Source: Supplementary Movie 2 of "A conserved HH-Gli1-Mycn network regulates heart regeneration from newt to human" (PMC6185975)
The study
The authors use newts, mice and human iPSC-derived cardiomyocytes to test whether hedgehog (HH) signalling has a role in cardiomyocyte proliferation and in the heart's response to injury, by activating or blocking the pathway with drugs and genetic tools.

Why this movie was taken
It is the drug-treated half of a pair of live-imaging experiments. Cardiomyocytes were isolated from postnatal day 7 (P7) αMHC-mCherry mice, plated on a fibronectin-coated glass-bottom dish, left 2 h to attach, then changed to medium with SAG, a small-molecule HH agonist, and filmed in an environmental chamber. The companion movie shows cells in DMSO (control). Red is mCherry driven by the cardiomyocyte-specific αMHC promoter, so it marks cardiomyocytes; the grey image appears to be transmitted light (not stated). Single panel, labelled 'αMHC-mCherry CMs with SAG'. Cells without red are not identified by the paper. No clock or scale bar is visible in the frames supplied; the frame interval and total duration are not stated in the text available.

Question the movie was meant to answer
How do individual P7 cardiomyocytes behave over time in culture with the HH agonist, for comparison with DMSO?

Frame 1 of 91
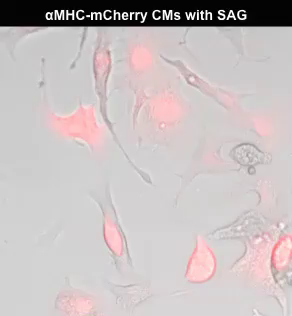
These are heart muscle cells from week-old mice, taken at about the age when, as known from other work, most mouse cardiomyocytes stop dividing. In their last cycles many duplicate their nuclei without splitting the cell, so only cytokinesis, one mCherry-positive cell becoming two, would show that a cardiomyocyte had truly multiplied. SAG activates Smoothened, the HH transducer that Patched normally holds off, and so favours Gli-driven transcription. The experiment asks how cells behave under that drive; the DMSO movie is needed to attribute any behaviour to it.

At this point the cells are attached to fibronectin and sparse, with room to spread or round up. One strongly mCherry-positive cardiomyocyte is stretched between adhesion points, its edges bowed inward by probable actomyosin tension; others are spindle- or teardrop-shaped, so the rod form of heart tissue is largely lost. Long, thin cells with weak mCherry extend processes among them; they could be low-expressing cardiomyocytes or other cells under overlapping signal. Granular cells without clear mCherry may be non-myocytes or damaged cells. The diffuse, rounded mCherry patches probably reflect thick or out-of-focus cells, and rounding alone does not establish mitosis. I see no clear cleavage furrow, and nuclei cannot be counted reliably with this reporter.

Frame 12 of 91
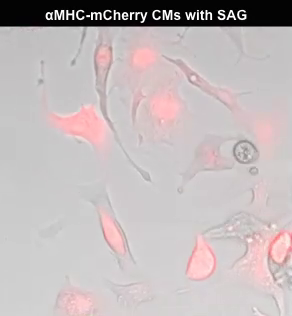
The cells are mostly remodelling their shape and adhesion, and no cardiomyocyte divides. The clearest change is in the granular cell without mCherry: it draws in its side lobe and becomes a smooth, sharply outlined sphere, with most of the change complete by frame 7. Rising cortical actomyosin tension with loss of adhesion would produce this. It could be mitotic rounding of a non-myocyte, but the coarse, vacuole-like interior shows no recognisable chromosome plate, so stress or early death is equally plausible.

Beside it, the flat, weakly mCherry-positive cell shortens its long process, whose tip becomes a small knob, as in retraction from an adhesion; some of its sharper outline may be a focus shift. The spindle-shaped cardiomyocyte lengthens its mCherry-rich body by about a fifth toward an unlabelled fan, probably by spreading. A second edge along its flank suggests that an unlabelled cell lies against it, so the fan may belong to that neighbour. The teardrop cell barely changes, so SAG has not visibly pushed these cardiomyocytes into cytokinesis so far.

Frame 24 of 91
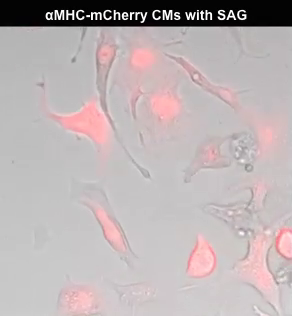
The rounded mCherry-negative cell has probably died. Between frames 12 and 14 its smooth outline abruptly gives way to a loose cluster of granules and blebs, then hardly changes. No two daughters emerge, which argues against the mitotic rounding I had left open. Apoptotic blebbing or membrane rupture would fit, but without a death marker I cannot choose between them.

The granular, mostly unlabelled cell beside the teardrop cardiomyocyte lets go of its surroundings: its pointed process swings away from that cell in one step between frames 15 and 16, and its opposite edge then meets a faintly mCherry-positive process. An actively crawling cell remaking its adhesions would do this, but so would elastic recoil after one attachment broke, so the swing alone does not show that the cell is healthy.

The cardiomyocytes change more slowly. The spindle cell carries mCherry-rich cytoplasm further along its unlabelled neighbour, while the star-shaped cell retracts its thin distal tail and smooths its spiky edge, consistent with cortical tension. The teardrop cell holds its shape, and no cardiomyocyte shows a furrow.

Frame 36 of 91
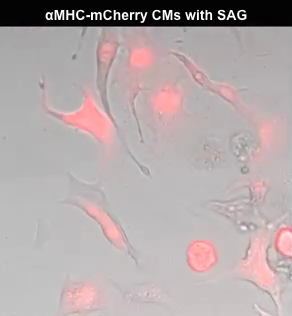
The teardrop cardiomyocyte has rounded up, the first change here that could lead to division. It keeps its pointed tip through frame 30, is nearly spherical by frame 32 and stays so. Its retained mCherry argues for an intact membrane. In mitosis, adhesions loosen while cortical actomyosin and internal pressure round the cell, and in dividing cardiomyocytes sarcomeres are known to come apart. Detachment or hypercontraction could look the same, and I can make out neither a chromosome plate nor a furrow in its mottled interior, so mitosis remains a guess.

The flat, weakly mCherry-positive cell beside the earlier dead one shows the opposite outcome: between frames 24 and 26 it loses its outline and most of its mCherry, leaving granules. Soluble mCherry escaping through a ruptured membrane would explain this, so it probably died by lysis.

The star-shaped cardiomyocyte slowly pushes out a new pointed process, still remodelling its adhesions.

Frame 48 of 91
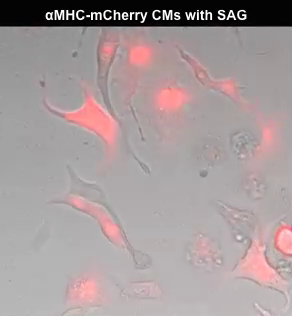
The rounded cardiomyocyte dies rather than divides. It remains a smooth, mCherry-filled sphere through frame 44, then by frame 46 is a loose cluster of granules with only faint signal. Its membrane probably ruptured and released soluble mCherry. No furrow or daughters appear, so my guess of mitosis now looks wrong; detachment or hypercontraction before death fits better.

The small mCherry-positive cell above the granular cell meets a similar end between frames 42 and 44, losing its outline and most of its signal. The granular cell pulls in the edge that had reached it at the same step, probably because their contact gave way. These deaths may reflect isolation stress; this movie alone cannot attribute them to SAG.

The unlabelled cell lying along the spindle cardiomyocyte opens a rounded lobe at its lower tip between frames 42 and 44, and by frame 46 the lobe is a rounded knob, more like a bleb or a retracting end than a spreading edge. The spindle cardiomyocyte itself keeps lengthening, and its mCherry now forms two swellings, perhaps thicker cytoplasm or nuclear regions, with a waist that slowly narrows between them. They remain joined with no furrow.

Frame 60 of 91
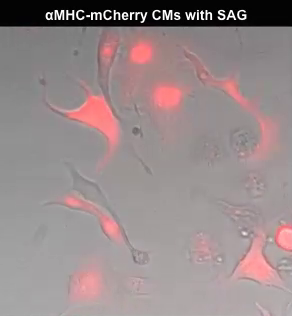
The surviving cardiomyocytes keep pulling and spreading, and none has divided. The spindle cardiomyocyte is drawn thinner in the middle, its neck narrowing step by step to about half its earlier width, so two mCherry-rich swellings stand at either end of a narrow, still mCherry-filled link. The change is gradual, without the sharp ingression of a cleavage furrow, and the cell stays elongated. Stretching between adhesions, with cytoplasm or perhaps nuclei gathered at each swelling, is the simplest reading, but this neck is now the place to watch for separation.

The knob at the lower tip of its unlabelled neighbour becomes smaller and more granular by about frame 52, which further favours a bleb or retracting end.

Near the persistent granular remnant, faint, gapped mCherry thickens into a continuous band linking the upper elongated cell to its neighbour. Cytoplasm may be moving into a long process, or two cells may be meeting; no membrane boundary resolves this. The spread cardiomyocyte below the granular cell thins its long arm and becomes a triangle with inward-bowed sides, a shape expected of a contractile cell pulling on a few adhesions. The star-shaped cardiomyocyte also extends its lower process, while the dead cells' remnants barely change.

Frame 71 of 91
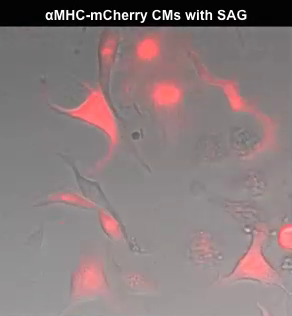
The spindle cardiomyocyte now shows the first good candidate for cell separation. Its neck, already thinning for many frames, gives way by frames 64-67, and by frame 71 two tapered, mCherry-positive bodies face each other across a narrow gap in the mCherry. Cytokinesis would explain two mCherry-positive products, but the cell stayed elongated throughout and showed no chromosome separation. Cultured newborn mouse cardiomyocytes that complete division are reported to round up first (PMC4558647), so tension pulling apart a possibly binucleate cell fits at least as well. The body began as one compact oval with no dividing line, which makes two cells lying end to end less likely, though overlapping cells could have slid apart. A thin bridge could remain.

The granular knob at the tip of the neighbouring mCherry-poor cell collapses into debris between frames 63 and 64 while that cell's body persists, so a local bleb or retracting end probably broke down, rather than the whole cell dying. The neck thins visibly at the same step. The two cells lie side by side, so a change in shared tension is possible, but one coincidence cannot show it.

The upper elongated cell gathers mCherry into a compact swelling at its bend, with a slimmer band continuing beyond it. This suggests cytoplasm moving or contracting locally, without a furrow.

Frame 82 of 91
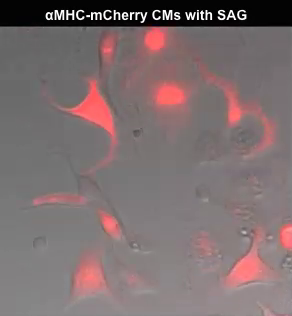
The two halves of the spindle cardiomyocyte are now moving apart, which strengthens the case that they are separate cells. The upper half draws its inner end away and shifts outward along its process, opening a gap without detectable mCherry by frames 80-82. Its mCherry is spread more evenly along a slender body, while the lower half stays compact and nearly in place. Both keep their signal, so neither has visibly lysed. Completed cytokinesis would fit, as would two cardiomyocytes that had merely been touching; a thin, dim bridge could still cross the gap, and nuclei remain unseen.

The upper elongated cell shifts its mCherry-rich swelling toward the granular remnant and pushes out a blunt tip there, while the band curving around the remnant leaves at its side. This looks like a branching protrusion, though a second contacting cell is possible.

The star-shaped cardiomyocyte gathers its spiky upper edge into one thicker process, so it is still remodelling its adhesions.

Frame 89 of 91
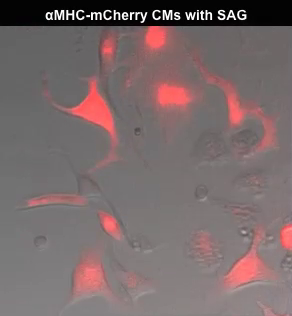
The two spindle-derived cardiomyocyte bodies remain apart and alive, which favours separation into two cells over a passing stretch. The upper one extends its outer end along its process while its inner end stays put, so it lengthens rather than retreats further; probably its leading adhesions pull against an anchored rear. The lower one keeps its compact form. A faint unlabelled edge runs from the upper body's inner end toward the mCherry-poor cell, so this end may be held there, and a thin bridge still cannot be excluded. Without visible nuclei or earlier rounding, cytokinesis is possible but unproven, and traction may have pulled one cell in two.

Around the granular remnant, the curved mCherry-positive band draws in its lower tip and broadens into a flat, triangular edge, as a spreading process or second cell would. The star-shaped cardiomyocyte fans out slightly at the bend of its lower process. All of these changes fall in the single step between frames 84 and 85, after which the cells do not move, so this interval adds only one new moment to the story and gives no speeds.

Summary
P7 cardiomyocytes stay alive in culture by keeping membranes intact and adhesions under actomyosin tension. SAG should activate Smoothened and favour Gli-driven transcription, which this movie does not report.

Most survivors remodel slowly: the star-shaped cardiomyocyte pulls in and sends out processes throughout, and the upper elongated cell gathers its mCherry into a swelling by frame 71. Others die. An mCherry-negative cell rounds by frame 7 and breaks up at frames 12-14. A flat, weakly mCherry-positive neighbour loses its outline and signal at 24-26, and a small mCherry-positive cell follows at 42-44. The teardrop cardiomyocyte rounds at 30-32 and probably lyses at 44-46, so its rounding did not lead to division.

The spindle cardiomyocyte starts as one compact oval, lengthens, and forms two mCherry-rich swellings by frame 48. The neck between them thins gradually, gives way at about 64-67, and leaves two bodies whose gap widens to the end. Both keep their signal. Separation is well supported; whether it was cytokinesis is open.

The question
The movie answers partly. In SAG, individual cardiomyocytes spread, retract and remodel (star-shaped cell, frames 1-89), die after rounding (teardrop, 30-46), or, in one case, become two mCherry-positive bodies (spindle, 48-89). That last event is the only candidate division I saw. Frames 67-89 show the separation best, but no frame shows chromosomes, a definite furrow or mitotic rounding. A thin bridge, or two cells that overlapped at the start, remains possible. In the companion DMSO field, attached mCherry-positive cells also spread and retract, but I saw none become two and none lose its signal abruptly. That contrast covers both the separation and the deaths. With one field each, it gives neither a division rate nor an effect of SAG; replicates are needed. Each recorded moment is held for about three frames, so the movie holds only about thirty, and abrupt means within one recording interval of unstated length.

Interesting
The spindle cardiomyocyte separates while still elongated. Newborn mouse cardiomyocytes that completed division in culture, including rare binucleate ones, rounded up first (PMC4558647). It could be an atypical division while attached, or a binucleate cell splitting under traction without new mitosis. I am fairly sure of the separation, unsure of the mechanism. Live nuclear and membrane markers, with an Aurora B or anillin reporter, would distinguish these from overlapping cells.

Several deaths fall close together, with abrupt mCherry loss beside earlier remnants. Dying cells might harm neighbours, but isolation damage, phototoxicity or chance could do the same. I am fairly sure of lysis, unsure of any link. Caspase and membrane-integrity dyes, varied light dose, and spatial statistics against DMSO would test this.

Some shape changes coincide with a neighbour's breakdown: the granular cell pulls in its edge as the small mCherry-positive cell dies (42-44), and the spindle's neck thins visibly as the adjoining cell's knob collapses (63-64). Lost contacts could release tension across touching cells, or the timing could be chance, since one step may span many separate events. My confidence is low. Faster imaging, with laser cutting of single contacts, would test it. mCherry seems to brighten in survivors, but this cannot be read as rising αMHC promoter activity: the transmitted background fades while the marker is already saturated on display.

